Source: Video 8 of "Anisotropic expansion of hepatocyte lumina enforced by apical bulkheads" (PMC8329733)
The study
The authors isolate hepatoblasts (liver progenitors, Dlk1+) from embryonic mouse livers, let them differentiate into hepatocytes in culture, and film how neighbouring cells form lumina, the spaces enclosed by their apical surfaces. They use siRNA to test which genes matter for lumen shape and cell polarity.

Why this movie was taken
It follows a group of differentiating hepatoblasts transfected with siRNA against Rab35, a small GTPase involved in endosomal recycling and actin organisation. Three panels show the same field: left, brightfield (grey); middle, plasma membrane label from the ROSAmT/mG mouse line (magenta); right, LifeAct-EGFP, which marks actin (green); F-actin is enriched at the apical, lumen-facing surface. Live widefield epifluorescence, 20x objective, imaging begun on day 3 of culture. One image every 10 min; the video covers 51 h, played at 12,000 times normal speed. No clock is printed. Scale bar 10 µm. No control cells are shown in this movie.

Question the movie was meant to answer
When Rab35 is depleted, what happens over time to the lumina, and to the shape and arrangement of the cells around them?

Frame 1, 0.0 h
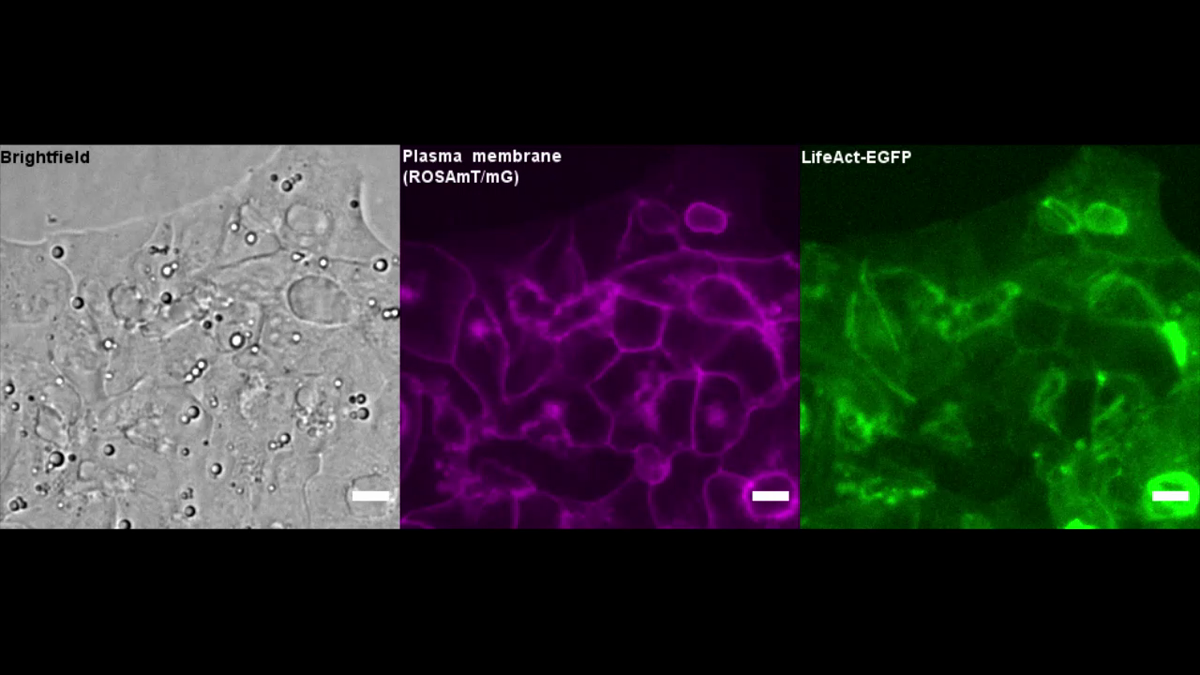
Differentiating hepatoblasts are building a sheet in which neighbours must agree on where their apical surfaces go. In normal hepatocytes, two adjacent cells each set aside a patch of their shared lateral membrane as apical, seal it with tight junctions and secrete into the gap. The resulting lumen elongates into a narrow, branching bile canaliculus, with cortical actin supporting its wall. Bile duct cells instead place one apical pole each around a shared, rounder lumen. Rab35 recycles endosomal cargo and influences actin; in kidney-derived MDCK cysts it helps deliver apical proteins to the site where a lumen starts. Depleting it here tests whether lumen shape, and with it cell arrangement, depends on that traffic.

At this point the cells are already joined, their membranes forming a polygonal network behind a thin, spread free margin. Apical organisation looks patchy. Some rounded, smooth-walled compartments carry both membrane label and LifeAct, including one near the margin and a larger one visible in brightfield; these are probably lumina, though large vacuoles are possible. Elsewhere, actin lies in irregular loops and streaks, and one intense wedge sits at a cell contact, possibly a compact apical domain. Uneven reporter expression may contribute to these brightness differences.

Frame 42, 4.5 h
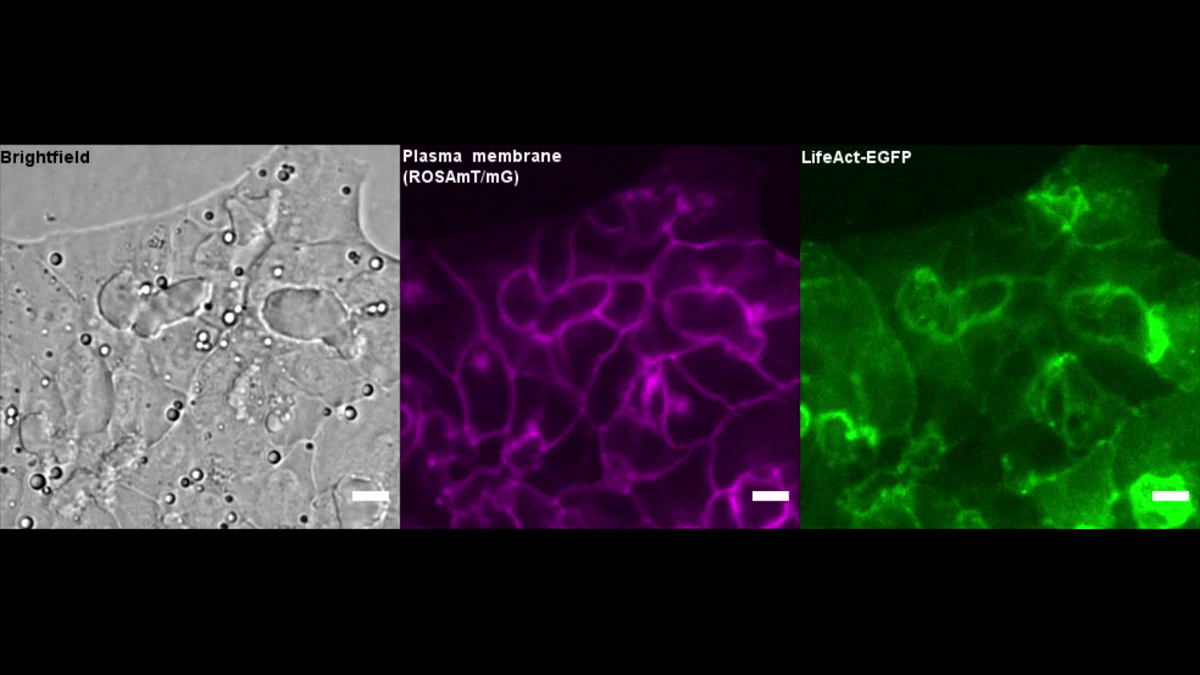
The cells are consolidating some lumina while losing others, so their apical spaces are still unstable. Inside the sheet, a ragged chain of membrane folds and actin loops resolves over about 3 h into a smooth-walled, two-lobed compartment with a sharp brightfield edge. The larger compartment grows by at least two-thirds in projected area (from about 190 to over 320 µm²) and gains a crisp border and an irregular extension beside the intense actin wedge. Membrane and LifeAct along their walls favour lumina over vacuoles, probably inflated by secreted fluid and supported by cortical actin.

Near the free margin, two adjacent apical spaces change in turn. The smooth one holds its shape until 1.9 h, tightens as its LifeAct coat brightens at 2.0 h, and by 2.2 h is a small membrane ring without LifeAct, which shrinks away by about 3.5 h. The LifeAct rise just before the collapse favours actomyosin contraction, with a failed seal also possible. As it empties, the flattened actin-lined loop next to it swells to 3.2–3.5 h, then buckles and crumples by 4.5 h. Fluid may have passed between them, but no channel is visible.

Between the lumina, a narrow, weakly labelled cell is squeezed as neighbouring membranes converge toward an actin-rich contact, perhaps a new shared apical site. Without controls, none of this can yet be assigned to Rab35 loss.

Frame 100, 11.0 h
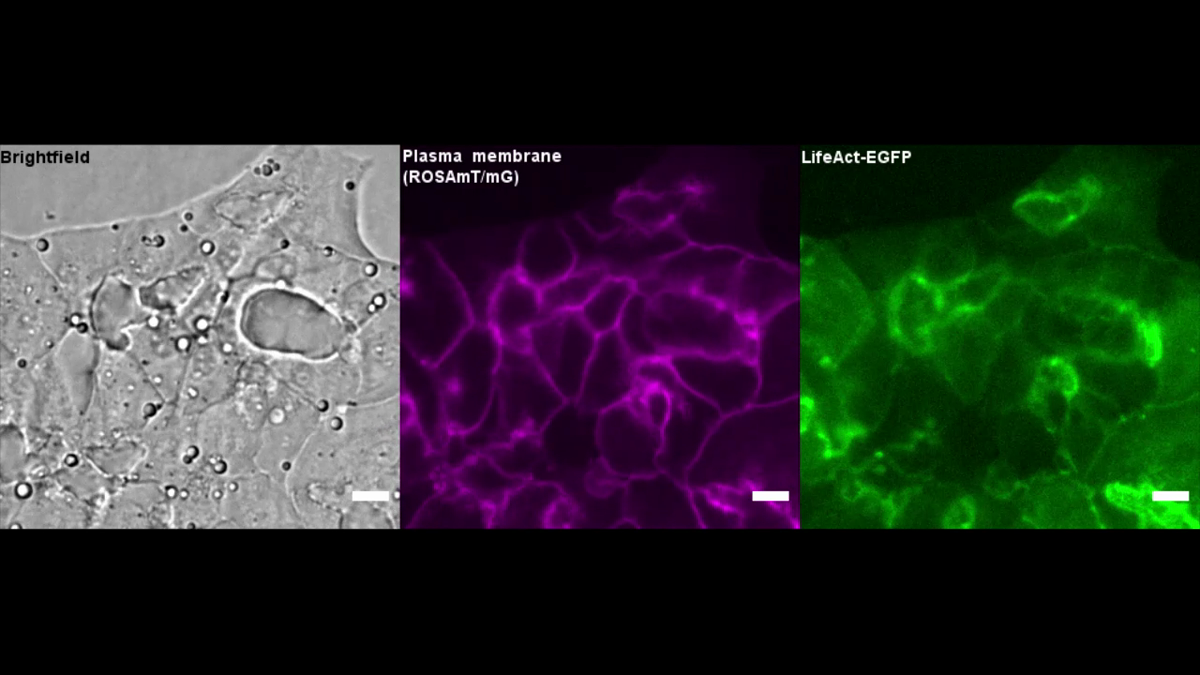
The cells now concentrate expansion in one large lumen while remodelling the others. That lumen widens by roughly 30% in projected area and rounds into a smooth oval, mostly by 8.9 h, absorbing its irregular extension near the actin wedge. This suggests fluid pressure pushing its wall outward. Its rim LifeAct becomes fainter and patchier away from the wedge, perhaps because the cortex is stretched thin, although defocus could contribute.

Thin LifeAct lines with brightfield counterparts appear across this lumen from about 6.5 h, and by 11 h one crosses much of its width. They could be folds spanning the lumen, like the apical bulkheads that connect facing hepatocytes across canaliculi (PMC9930133), or seams between cells forming its roof or floor; the membrane label shows no clear matching line.

The two-lobed compartment did not stay consolidated. One lobe shrinks into ragged folds, while the other narrows behind a thickening actin crescent, consistent with drainage plus cortical contraction. Near the margin, the crumpled loop reopens by about 6.6 h and persists with a changing outline, so its own collapse was reversible.

At the central contact, the converging membranes condense from a fan into a small actin-rich ring by 11 h, strengthening the idea of a new apical site. Enlargement into a rounded space, rather than a narrow canaliculus, would fit altered polarity after Rab35 loss, but this movie lacks controls.

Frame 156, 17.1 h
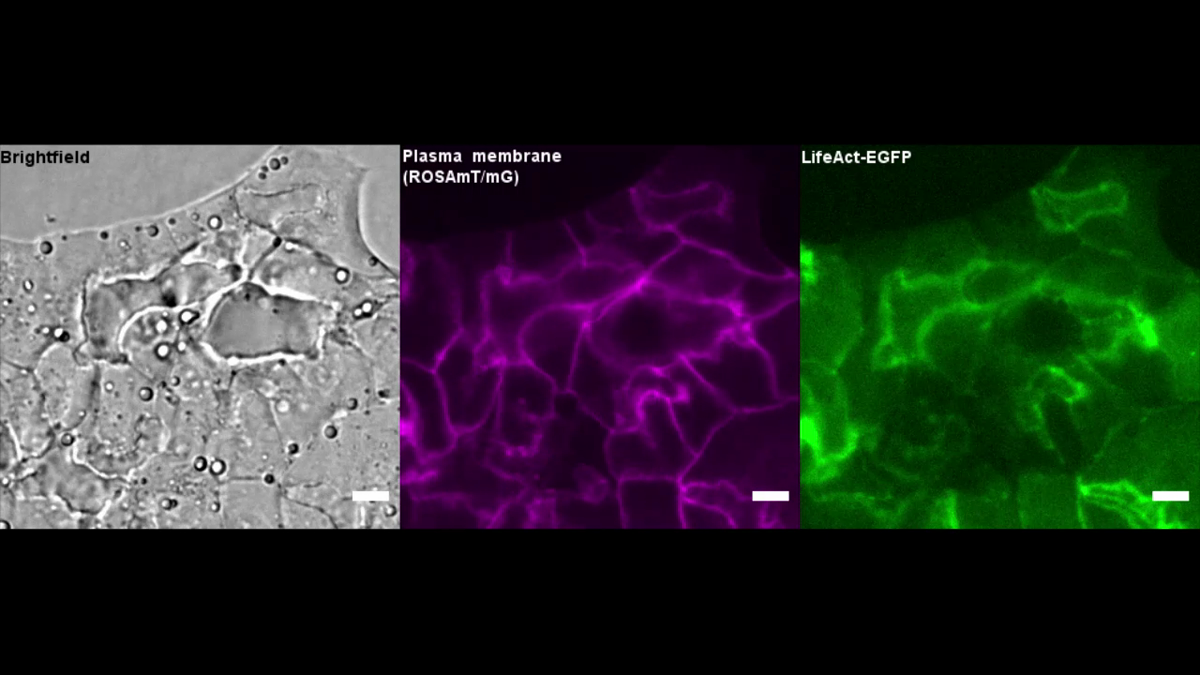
The cells have shifted expansion toward the compartment that seemed to be draining at 11 h. From about 13 h its folded lobes open into one broad, bent lumen, which by 15–17 h extends around a vesicle-filled cell toward the large lumen. Membrane and LifeAct follow both its walls, so its apical cortex seems to spread as it fills. The earlier shrinkage was therefore reversible.

The large lumen still grows, by roughly 10–25% in projected area, but loses its smooth oval form: its wall becomes angular and, near the actin wedge, scalloped. The thin LifeAct line across it stays clear to about 14 h, then becomes a ragged edge by 16–17 h. If it was a fold tying opposite walls together, its loss would let the lumen widen; if it was a seam between overlying cells, those cells have simply shifted. Uneven cortical tension could explain the angular outline.

The small cell profiles between the two lumina are compressed or displaced until a thin boundary separates them at 17.1 h; I see no clear fusion. The central actin ring opens into a hooked fold rather than inflating, weakening its reading as a growing lumen. The marginal loop persists, now elongated. Cells bending around broad cavities would fit altered apical organisation, though without controls Rab35 loss cannot be singled out.

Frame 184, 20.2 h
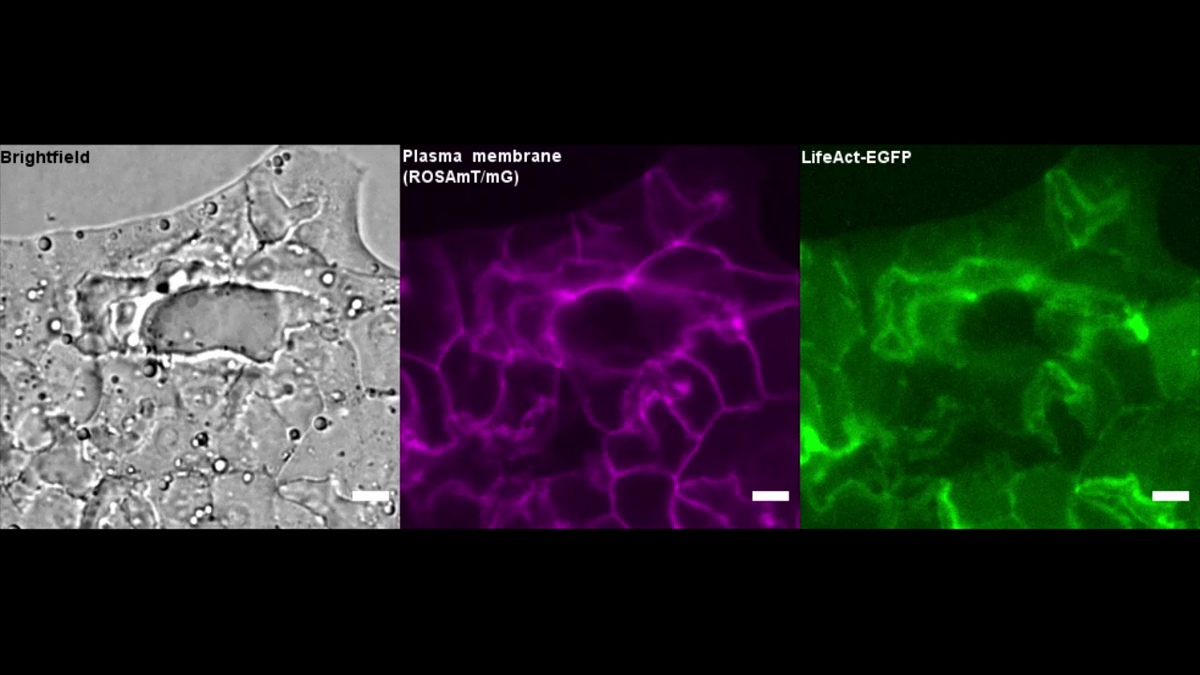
The two neighbouring lumina now change in opposite directions: the large one expands again while the bent one empties. From about 18 h the large lumen pushes toward the vesicle-filled cell, its wall there becoming smooth and convex, and that cell is squeezed from a broad body into a narrow crescent. The bent lumen still has a clear cavity at 18.7 h, then narrows along the shared side, and by 20.2 h its actin-lined walls lie close together in folds.

A pressure difference could drive this, the fuller lumen compressing its neighbour, and fluid might pass between them through leaky junctions, as in mouse blastocysts, where small lumina drain into larger ones. Independent leakage of the bent lumen is equally possible. Membrane still separates the two, so I see no fusion. The regained smooth wall suggests that the angular shape at 17.1 h was temporary.

The actin wedge condenses at its contact, while the marginal loop folds into a V and the central fold stays crumpled.

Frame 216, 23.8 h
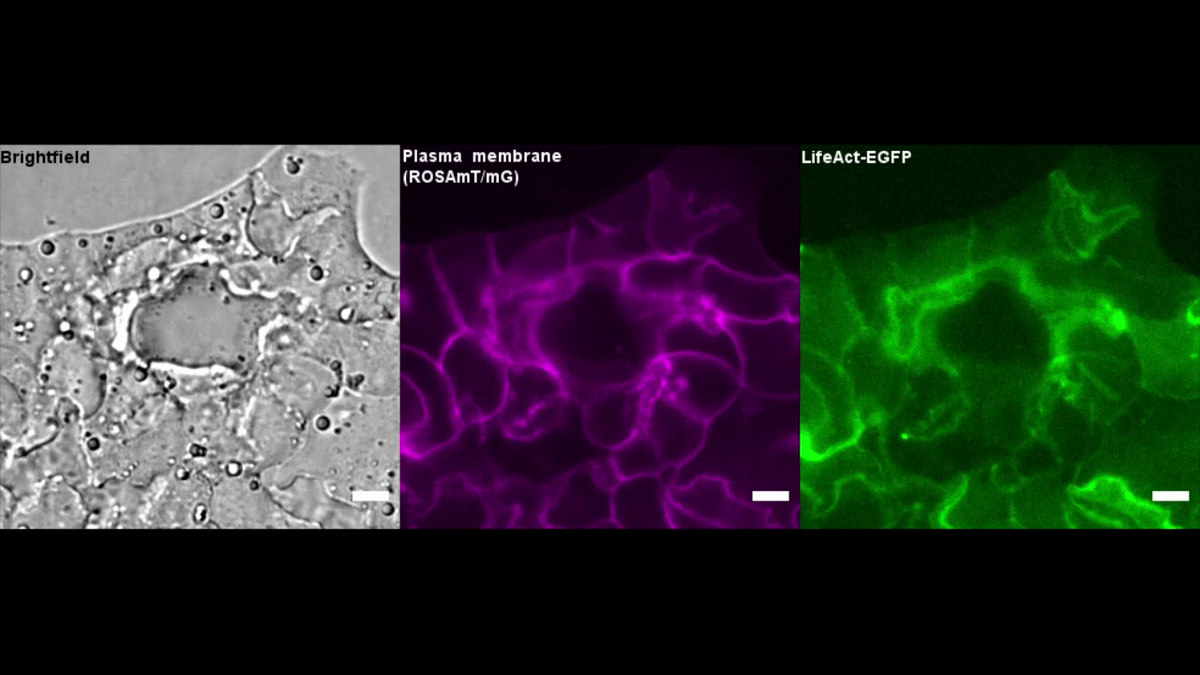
The large lumen changes shape while still growing. Between about 20.8 and 22 h its wall bulges toward the free margin, between two cells whose membranes had met there, and the end of the elongated cell beside it becomes blunt and withdraws. Its long axis stays near 40 µm while its short axis widens from about 22 to 31 µm, so the flat oval becomes a taller, roughly polygonal space with about a fifth more projected area. This suggests that pressure is finding a compliant stretch of wall as tension shifts among the bordering cells. A broad LifeAct band arches over the bulge, so cortical actin probably reinforces or resists it.

The bent lumen does not refill: its actin-lined walls stay closely paired, consistent with sustained drainage or compression. The actin wedge loosens after its earlier condensation, and membrane puncta gather there. The central fold compacts from a V into a dense, vesicle-like membrane cluster, while the adjoining cell rounds up and shows fine actin streaks radiating from it. The cluster could be retrieved apical membrane or a crumpled lumen; a Rab35-related recycling defect is possible but untested here.

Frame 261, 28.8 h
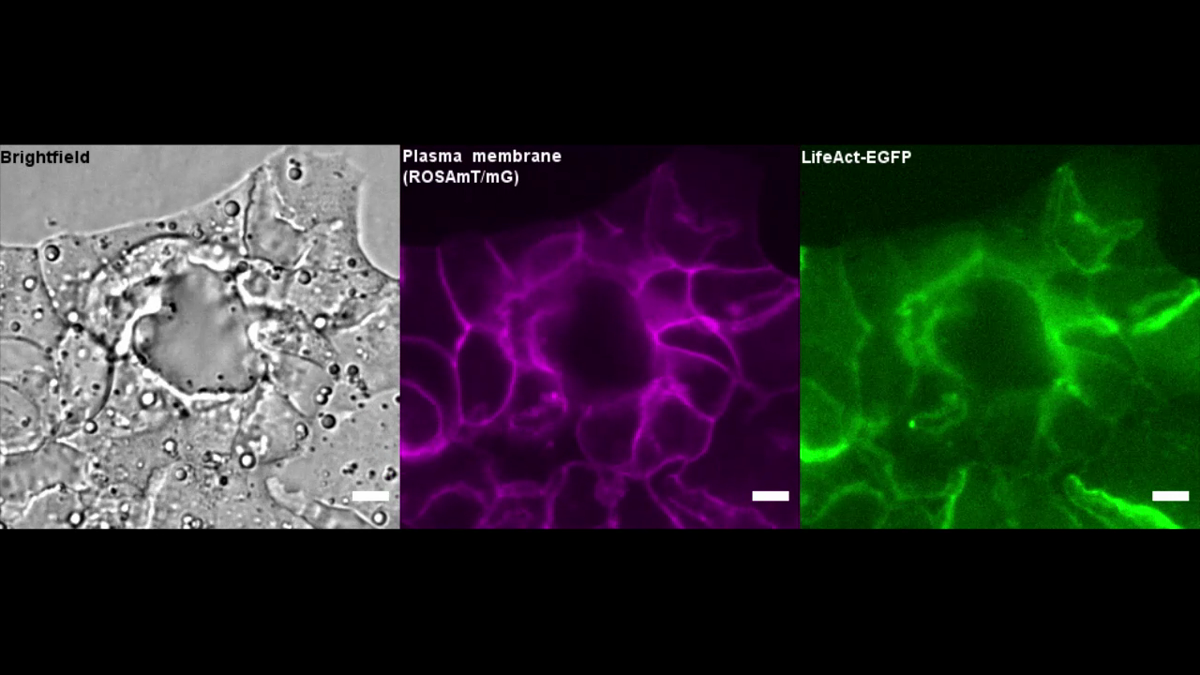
The cells on the side of the large lumen away from the bent lumen are organising around it as a shared apical centre. The cell that had rounded up loses its radiating actin streaks by about 25 h and becomes a tapered wedge. With its neighbours it now fans outward from the lumen, their side membranes straight and LifeAct concentrated where they converge on the wall. One apical pole per cell around a rounded space resembles a duct or cyst more than a canaliculus, as altered polarity after Rab35 loss might produce, though no control shows this.

The central membrane cluster thins by about 26 h into a forked junction with an actin-rich apex against the lumen. Its membrane was probably internalised or merged into the apical wall, which favours a transient remodelling site over a stable trafficking block.

The lumen becomes taller and rounder, while the bent lumen stays closed. Beyond the actin wedge, a crumpled actin loop becomes a long, bright band between paired membranes, probably a slit-like lumen, so elongated apical contacts still form.

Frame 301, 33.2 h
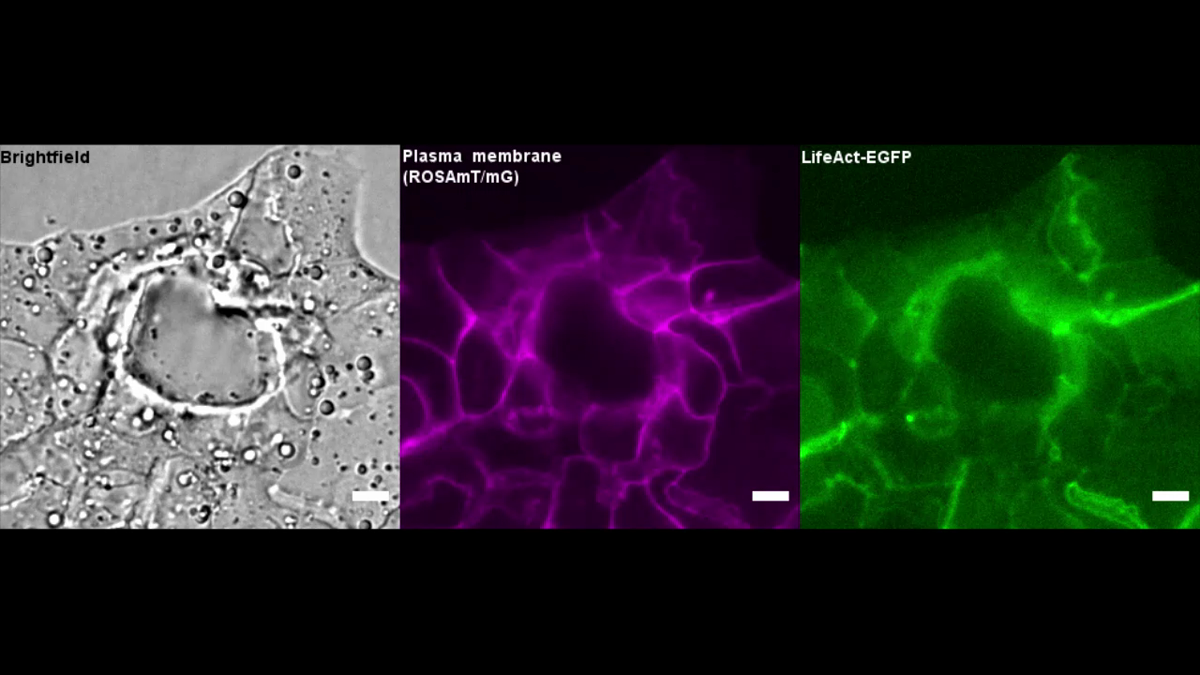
The cells beside the large lumen are joining neighbouring apical sites, then closing the space between them. The remaining gap between the actin wedge and the long slit beyond it closes by about 30.2 h, giving one actin-rich track that ends in a dense focus on the large lumen's wall. Its paired walls bow apart into a lens by 31–32.4 h, supporting the slit-lumen reading, then within about 45 min collapse into a thin, straight strand with one membrane line. Sudden drainage, or actomyosin contraction pulling the contact taut, would fit. Fluid could have entered the large lumen, but I see no open channel.

The large lumen broadens and its far wall smooths, yet it stays indented near the dense actin focus, which may anchor it under tension. The bent lumen remains compressed, and the marginal loop reopens, then crumples again. The slit's loss means the elongated apical space was unstable while the rounded one persisted, though whether Rab35 loss causes that bias needs controls.

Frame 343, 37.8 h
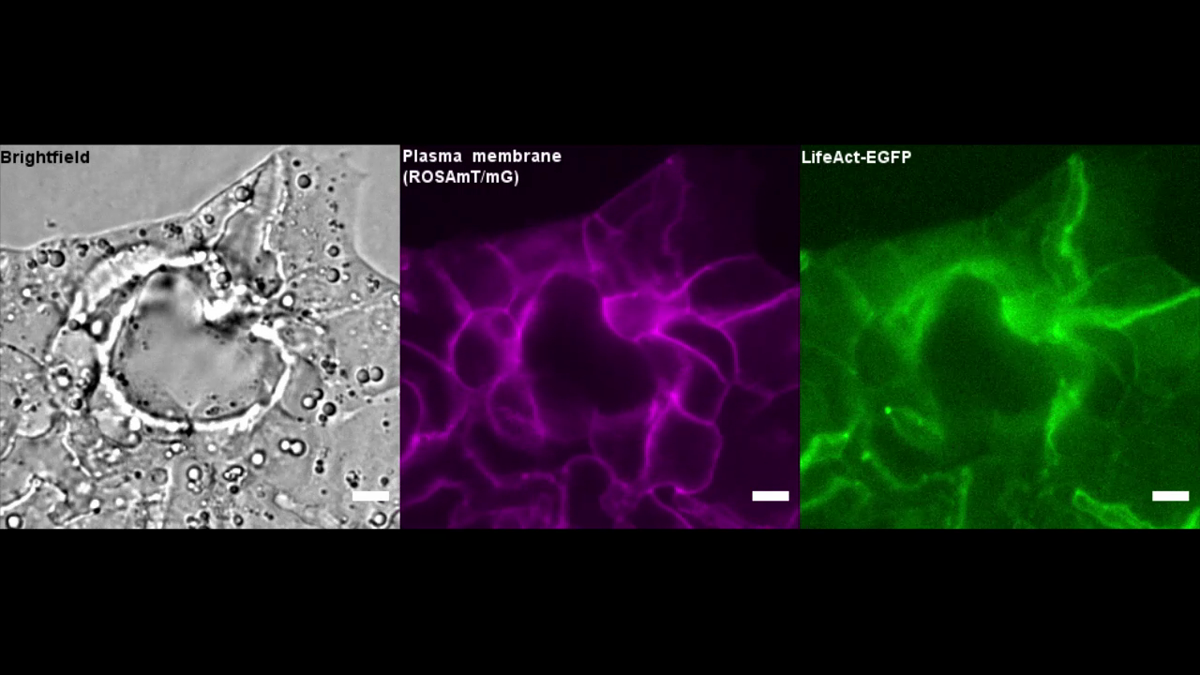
The large lumen keeps filling, but its wall yields unevenly. Through small, steady steps it broadens and extends deeper into the sheet, away from the free margin, gaining roughly a third in projected area. The wall by the former actin wedge stays put, so the notch there deepens and the lumen becomes kidney-shaped. A compact, membrane-rich cell projects into this notch under a broad LifeAct cap that replaces the dense focus, while the taut strand behind it persists. Spreading actomyosin probably stiffens this stretch; pressure in the cell itself could also push the wall inward. This modifies my point-anchor reading: resistance now looks distributed across a cell.

The cells flanking the lumen become rounder, with convex borders, especially by 37.8 h, perhaps from compression or rising cortical tension. Where a cell contact meets the deep wall, two fine lines run inward in brightfield from about 37 h; without a LifeAct match, they may be cell seams or shallow folds.

The marginal actin loop stays open past 36.5 h and narrows into a single band by 37.8 h, and the distant elongated actin loop also narrows, consistent with drainage. One rounded lumen thus continues to outlast narrower spaces, though without controls Rab35 loss cannot be singled out as the cause.

